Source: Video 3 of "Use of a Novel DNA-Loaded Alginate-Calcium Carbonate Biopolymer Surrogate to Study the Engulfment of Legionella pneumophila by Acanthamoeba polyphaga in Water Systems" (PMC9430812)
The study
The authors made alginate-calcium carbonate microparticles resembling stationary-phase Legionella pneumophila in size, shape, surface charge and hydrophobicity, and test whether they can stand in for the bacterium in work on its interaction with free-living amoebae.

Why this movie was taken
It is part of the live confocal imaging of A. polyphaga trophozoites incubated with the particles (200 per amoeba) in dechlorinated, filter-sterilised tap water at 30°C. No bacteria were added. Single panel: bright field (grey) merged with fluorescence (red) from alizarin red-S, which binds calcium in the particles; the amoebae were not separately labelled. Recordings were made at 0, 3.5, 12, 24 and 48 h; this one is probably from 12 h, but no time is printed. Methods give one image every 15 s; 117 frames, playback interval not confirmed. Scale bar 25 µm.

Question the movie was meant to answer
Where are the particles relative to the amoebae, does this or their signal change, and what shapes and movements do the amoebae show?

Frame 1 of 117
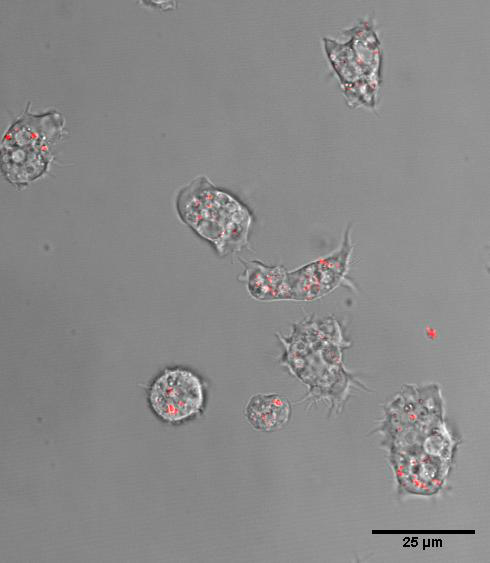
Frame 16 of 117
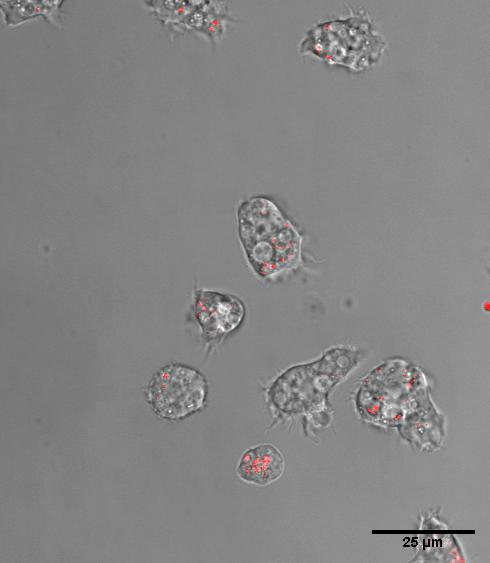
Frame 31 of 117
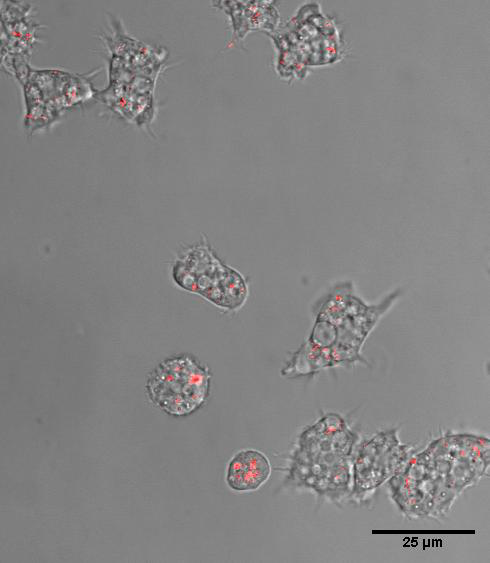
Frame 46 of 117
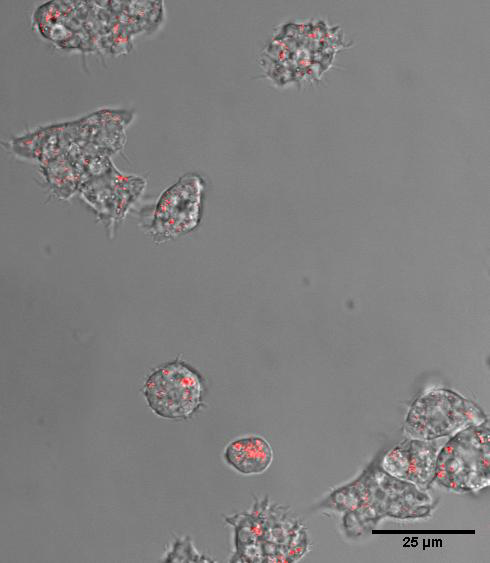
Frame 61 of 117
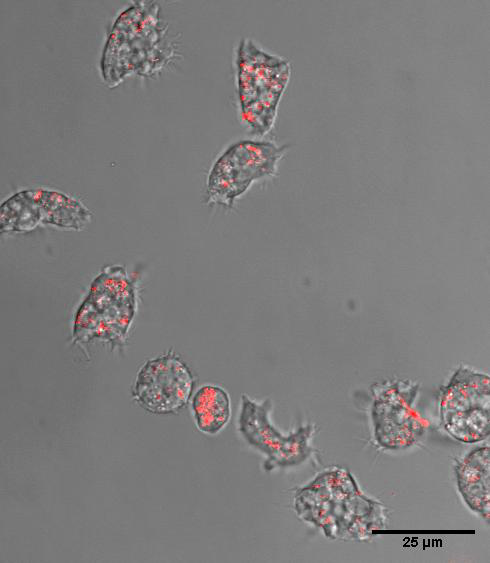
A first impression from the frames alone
One small, round, non-crawling cell fills with signal earlier than the others, then levels off. Seen: scattered spots at frame 1 become a dense mass by frames 24-31, while neighbours stay near baseline. The mass covers about two-thirds of the cell by frame 94, with no capture seen, and leaves a clear rim at the periphery. The cell stays round and nearly spineless. Inference: it may be condensing vacuolar cargo as a pre-encystment or sick cell would, binding leaked dye in its own calcium or acidic stores, or dying with a permeable membrane. Its different time course is hard to explain by a field-wide gain change alone.

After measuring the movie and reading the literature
Small round amoeba probably already full of particles
A single small round amoeba seems to fill with red particles over the recording, but a still in the paper that matches frame 11 by eye shows it already densely red, so most of the later filling is probably a field-wide change in focus or display showing up first in the most heavily loaded cell.

First, the limits: this is one cell in one movie, and the decisive tests, raw fluorescence and a z-stack, cannot be run here. The cause of the signal rise is therefore inferred.

Acanthamoeba fed with dyed alginate-calcium carbonate particles sometimes rounds up and stops crawling while holding its cargo. The first reader picked out one such cell, about 10 um wide, that seemed to fill with red ahead of its neighbours and level off, and offered condensing cargo, bound dye or death.

The displayed change is there. With the outline tracked in all 117 frames, red cover goes from 9% to about 60% and levels off near frame 93; other amoebae go from 3% to 21%. It has the highest cover of all regions in 117 of 117 frames. Almost no red lies round it after frame 20. The 'dense mass by frames 24-31' is overstated: cover is about 22% then.

Most of the filling is probably not an event in this cell. Supplementary Fig S2 matches frame 11 by eye in 7 of 7 bodies compared. In its fluorescence panel the small cell is already a dense mass and its neighbours are well loaded, while the movie shows 18% and 2%. How the figure was processed is unknown, so contrast, smoothing or projection may add to the difference.

An early rise and early plateau are what a field-wide change would give in the most loaded cell. On a probit scale its lead over the others is nearly constant over frames 21-110 (1.23-1.41, threshold 40). It is not exactly constant: slopes are 0.83 and 0.84 at the two lower thresholds, the lead shrinks slightly, and it is 1.02 at the end. Bright field drifts over the same period: background falls from 137 to 114 and the halo grows. Against this, edge sharpness hardly moves and frame-to-frame fluctuations are not coupled, so I cannot say whether focus, gain or display changed.

Frames 1-20 do not fit. The small cell doubles its cover while the others halve, and the one other round cell also falls. The small cell is then losing a pale lobe and rounding. Gathering of internal cargo, or a different section through a settling cell, would both do this.

Encystment, bound dye and death were not tested by any stain. Nothing seen requires them: area is steady, the rim is clear and others rise by a similar factor (7.3x against 6.7x).

The paper reports rounded, loaded, non-motile trophozoites and arrows what matches this cell, without a time course.

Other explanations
1. Real redistribution of cargo already inside, or a different optical section as the cell rounds and settles. For: in frames 1-20 only this cell rises and its outline changes; the other round cell does not follow. Against as the whole account: Fig S2 already dense at about frame 11, near-flat gap later. As a part of frames 1-20: 45%; as the main cause of the whole rise: 17%.
2. Pre-encystment condensation. For: round, nearly spineless; the paper links rounding to encystment. Against: steady area, no wall seen, about 29 min at most, others rise by a similar factor. No cellulose stain, untested. 4%.
3. Dye binding the cell's own calcium, or a dying permeable cell. For: no capture seen. Against: granular red with a clear rim, intact outline, Fig S2 already dense. No viability dye, untested. 4%.
4. Fresh uptake. Against: almost no red round the cell after frame 20; uptake from above or below the section cannot be excluded. 3%.
Unlisted: 2%. Display saturation and limited area explain part of the plateau under any account.

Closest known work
Nearest, and the only paper opened: PMC9430812 (source). Same: Fig S2 shows the matching cell rounded and particle-loaded. Different: one still, no time course. Left as new: only the unexplained early step in frames 1-20, in 1 cell. Search results not opened: PMC3819376 (Campylobacter in A. polyphaga vacuoles; bacteria, not rounding), PMC12626805 and PMC9806144 (Acanthamoeba motility, aggregation, encystment; no particle signal in the abstract openings), PMC8309385 (alizarin red S stains mineral in hydrogel microspheres inconsistently). Four searches showed no title or opening on particle signal rising in one rounded amoeba.

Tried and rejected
First automatic tracker lost the cell. Raw fold rise alone was too weak because cover is bounded; replaced by the probit gap. Detrended correlation found no coupling to halo or neighbours. The larger round cell as control: rough disc, frames 1-63 only, not followed to the end. Frame-to-frame similarity of the red pattern after alignment (0.76-0.92 at one frame) could not tell living movement from drift. Numerical registration of Fig S2 to the movie was not possible: figure files are not readable in the sandbox. No duplicated frames.

